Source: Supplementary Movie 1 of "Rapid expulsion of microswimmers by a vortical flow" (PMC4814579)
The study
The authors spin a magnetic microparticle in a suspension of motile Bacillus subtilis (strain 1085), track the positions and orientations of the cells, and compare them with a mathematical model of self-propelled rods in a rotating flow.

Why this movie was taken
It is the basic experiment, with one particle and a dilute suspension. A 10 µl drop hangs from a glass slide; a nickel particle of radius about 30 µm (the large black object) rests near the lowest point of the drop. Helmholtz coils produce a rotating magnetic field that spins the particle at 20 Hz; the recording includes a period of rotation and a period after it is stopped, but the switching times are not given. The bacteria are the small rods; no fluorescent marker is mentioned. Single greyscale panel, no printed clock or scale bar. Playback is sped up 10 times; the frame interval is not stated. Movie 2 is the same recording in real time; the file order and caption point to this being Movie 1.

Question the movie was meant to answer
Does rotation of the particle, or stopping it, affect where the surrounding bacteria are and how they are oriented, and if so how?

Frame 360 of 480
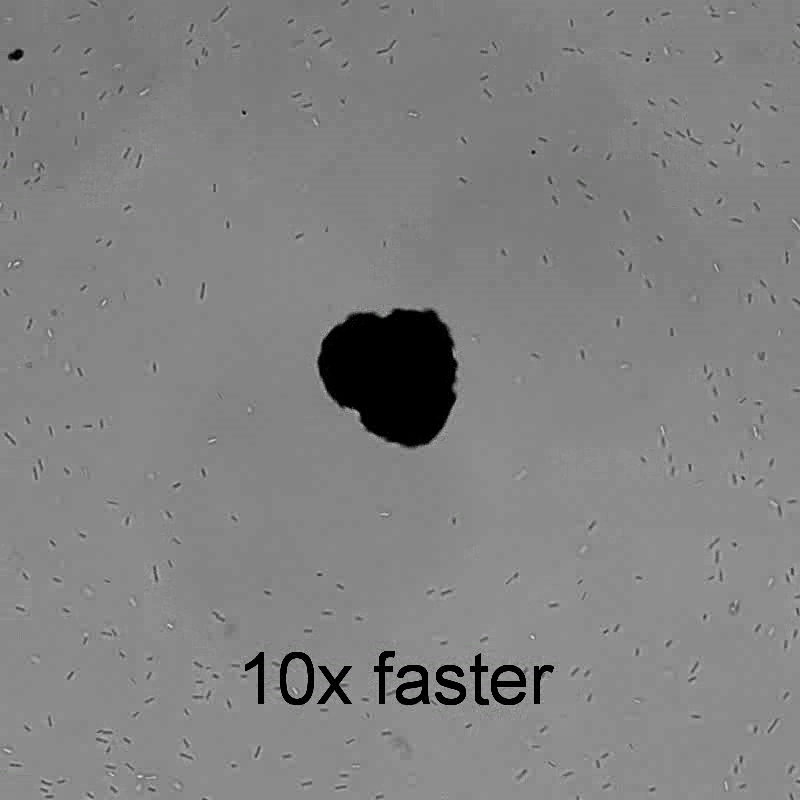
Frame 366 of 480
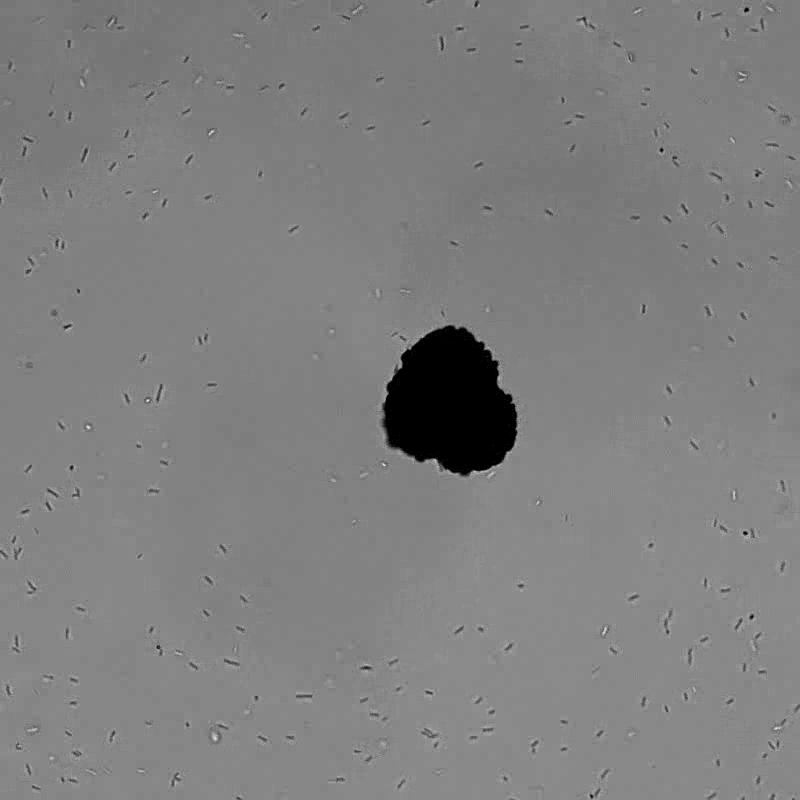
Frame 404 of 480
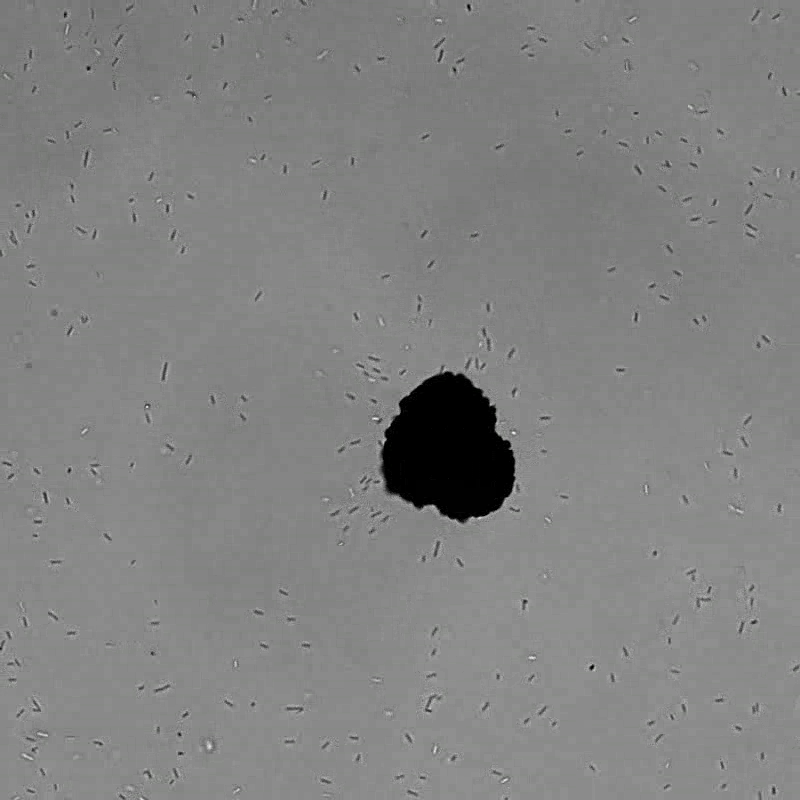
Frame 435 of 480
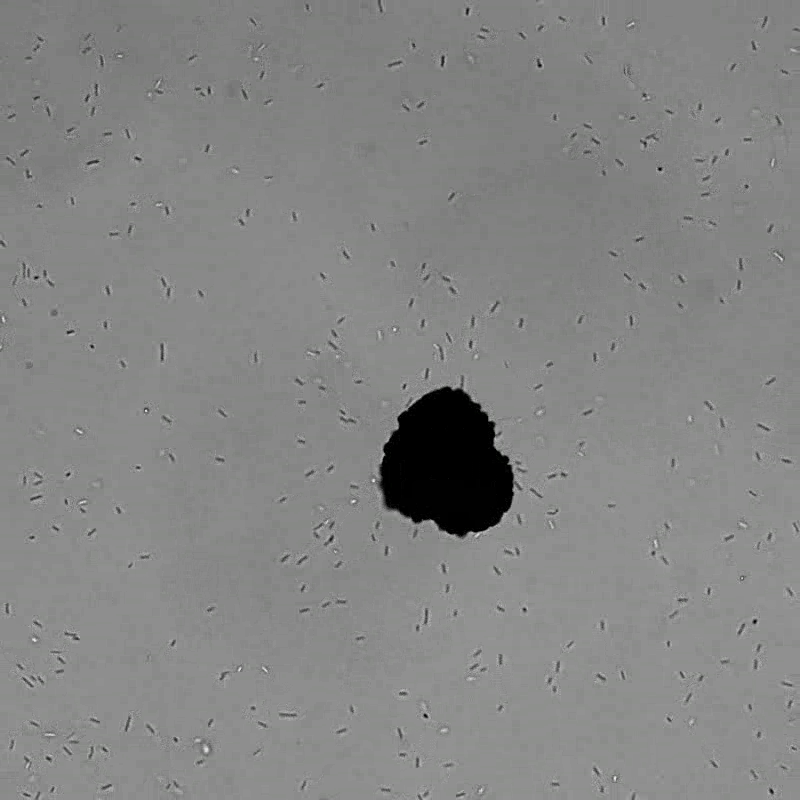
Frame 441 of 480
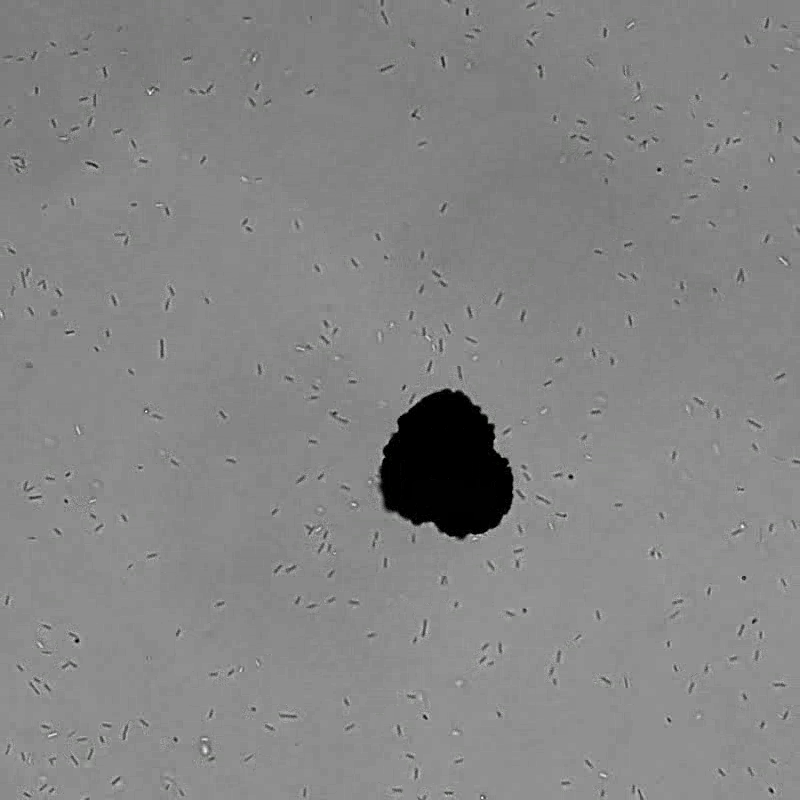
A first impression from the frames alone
Stopping the vortex releases a hidden store of swimmers from under the particle. Seen: at the end of stirring the particle is surrounded by a nearly empty zone (356-366). Soon after the halt, dark rods poke end-first past the rim (366-384). By 397-404 several dozen radiate outward, while the fluid beyond them is still sparse, so the outer population cannot have supplied them. Traced rods near the surface move outward at about 0.5-1 µm per frame, like swimming cells, and almost none move inward. In the baseline (1-42), cells near the rim moved both ways. Inference: the vortex that expels cells in the plane also keeps swimmers in the gap or polar region of the particle, perhaps because shear turns them before they can get out or because they press against the confining surface. The background predicts neither retention nor a burst. Alternatives are that the gap always holds this many cells and only the empty surroundings make the exit visible, that axial inflow feeds cells to the pole, or that a particle settling after spin-down squeezes fluid out.

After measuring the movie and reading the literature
Swimmers trapped by spinning particle escape when stopped
When one spinning particle was stopped, some 50 to 70 bacteria hidden by it swam out past its rim, an effect the source paper itself reports and counts.

The first reader saw something real and read it correctly, but the source paper already reports it. First the limits: this is one halt in one recording, cells under the particle cannot be seen before it, and no killed-cell or bead halt was filmed. A stillness test that finds the stopped periods here finds no halt after rotation in Movies 3-6. Movie 2 is the same recording.

After minutes of spinning, the fluid beside the particle is nearly empty of bacteria: 0-1 dark rods within 60 px (about 27 µm) of the rim at frames 352-360, against about 38 in the baseline. After the halt at frame 361, rods appear at the rim and leave. The count within 60 px reaches 43 at frame 409. Within 120 px the excess averages 46 cells at frames 405-411 and 66 at 432-438. During the first emergence the ring just outside holds only 2-5 cells, so these did not come from outside.

Of 31 crossings of a contour 20 px from the rim in frames 363-410, 29 were outward; the baseline had 11 out and 13 in. Cells emerged on all four sides, at the speed of swimmers far away. Net 49 crossed by frame 458, against 13-15 expected under the silhouette in one focal layer.

Some measurements cut the other way. Outward flux close to the rim is only about twice the baseline outward flux. Distant cells drift inward after the halt, so the late count may include cells from outside. The particle slides, and the check against squeezed fluid rests on four out-of-focus objects, none at the rim. Hidden depth is unknown. This movie alone therefore shows release, while enrichment by rotation is inferred.

The paper supplies that evidence. Its section 'Trapping of bacteria' says cells are trapped by the flow, hidden by overlap, and swim away when rotation ends. Table 1 gives 4-6, 65-70 and 90-100 trapped cells at 3, 20 and 40 Hz, near my count at 20 Hz. Fig. 1c's legend and the movie caption mention the release; Figs 2 and 3 do not show it.

The passages read leave the trap unexplained. PMC5883006 (2018) proposes a stagnation zone beneath the particle and images accumulation at 400 Hz. That it acts at 20 Hz is inference, about 70% likely.

Conclusion: confirmed, correctly interpreted, already published; low interest.

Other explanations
1) The gap always holds this many cells, and the empty surroundings merely reveal them: about 5%. For: 16 outward crossings at 12 px in the baseline, and outward flux after the halt only about twice that; hidden depth unknown. Against: baseline was balanced by 15 inward; 49 left against 13-15 expected in one layer; N_trap rises with frequency.
2) Squeeze flow or uncovering as the particle slides: about 2% as main cause. For: the particle jumps and slides, and no passive halt was filmed. Against: emergence on the leading (south) side too (7 births) and speed equal to swimming. Bright out-of-focus objects 60-79 px away moved -0.26 to +0.44 px/frame radially, two in and two out. This is weak: 4 tracks, none next to the rim.
3) Cells coming into focus from above: about 2%. For: 12 tracks began 20-120 px out, some of which may be re-detections. Against: 35 began at the rim and went out; the follow-up places the cells in a thin layer beneath the particle, at 400 Hz.
4) Refilling from outside: not the early burst (60-120 px ring empty), but a possible part of the count after about frame 410, since far cells drift inward.
5) Axial inflow to the pole is part of the stagnation-zone mechanism, not excluded and not tested.
6) Splice or speed artefact: rejected; Movie 2 shows the same sequence.

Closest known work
PMC4814579 (source paper, opened): same recording and same effect; 65-70 trapped at 20 Hz against my 46-66 excess cells and 49 net crossings. Left over: only the time course and the direction-by-direction counts.
PMC5883006, 'Instability of expanding bacterial droplets', 2018 (opened as passages): cells accumulate beneath a spinning particle of 30 µm radius and are released on cessation; a stagnation zone is proposed, with optical coherence tomography and fluorescence evidence. Differs: 400 Hz, dense disk, explosive instability. It says the nature of the accumulation was not clarified in the 2016 paper.
Other search results were seen as titles and openings only.

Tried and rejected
A second halt or a killed-cell halt: searched in Movies 3-6, none. Supply from outside for the early burst: rejected by the empty 60-120 px ring; for the late count it is not excluded. Passive squeeze flow: no consistent outward drift, but only 4 tracks. Sped-up burst: rejected. Linking was nearest-neighbour with a 6 px limit, so crossings are approximate and lost tracks may be missed; the same method found balanced traffic in the baseline. My earlier 'about 70' used a single-frame peak; averaged frames give 46-66.

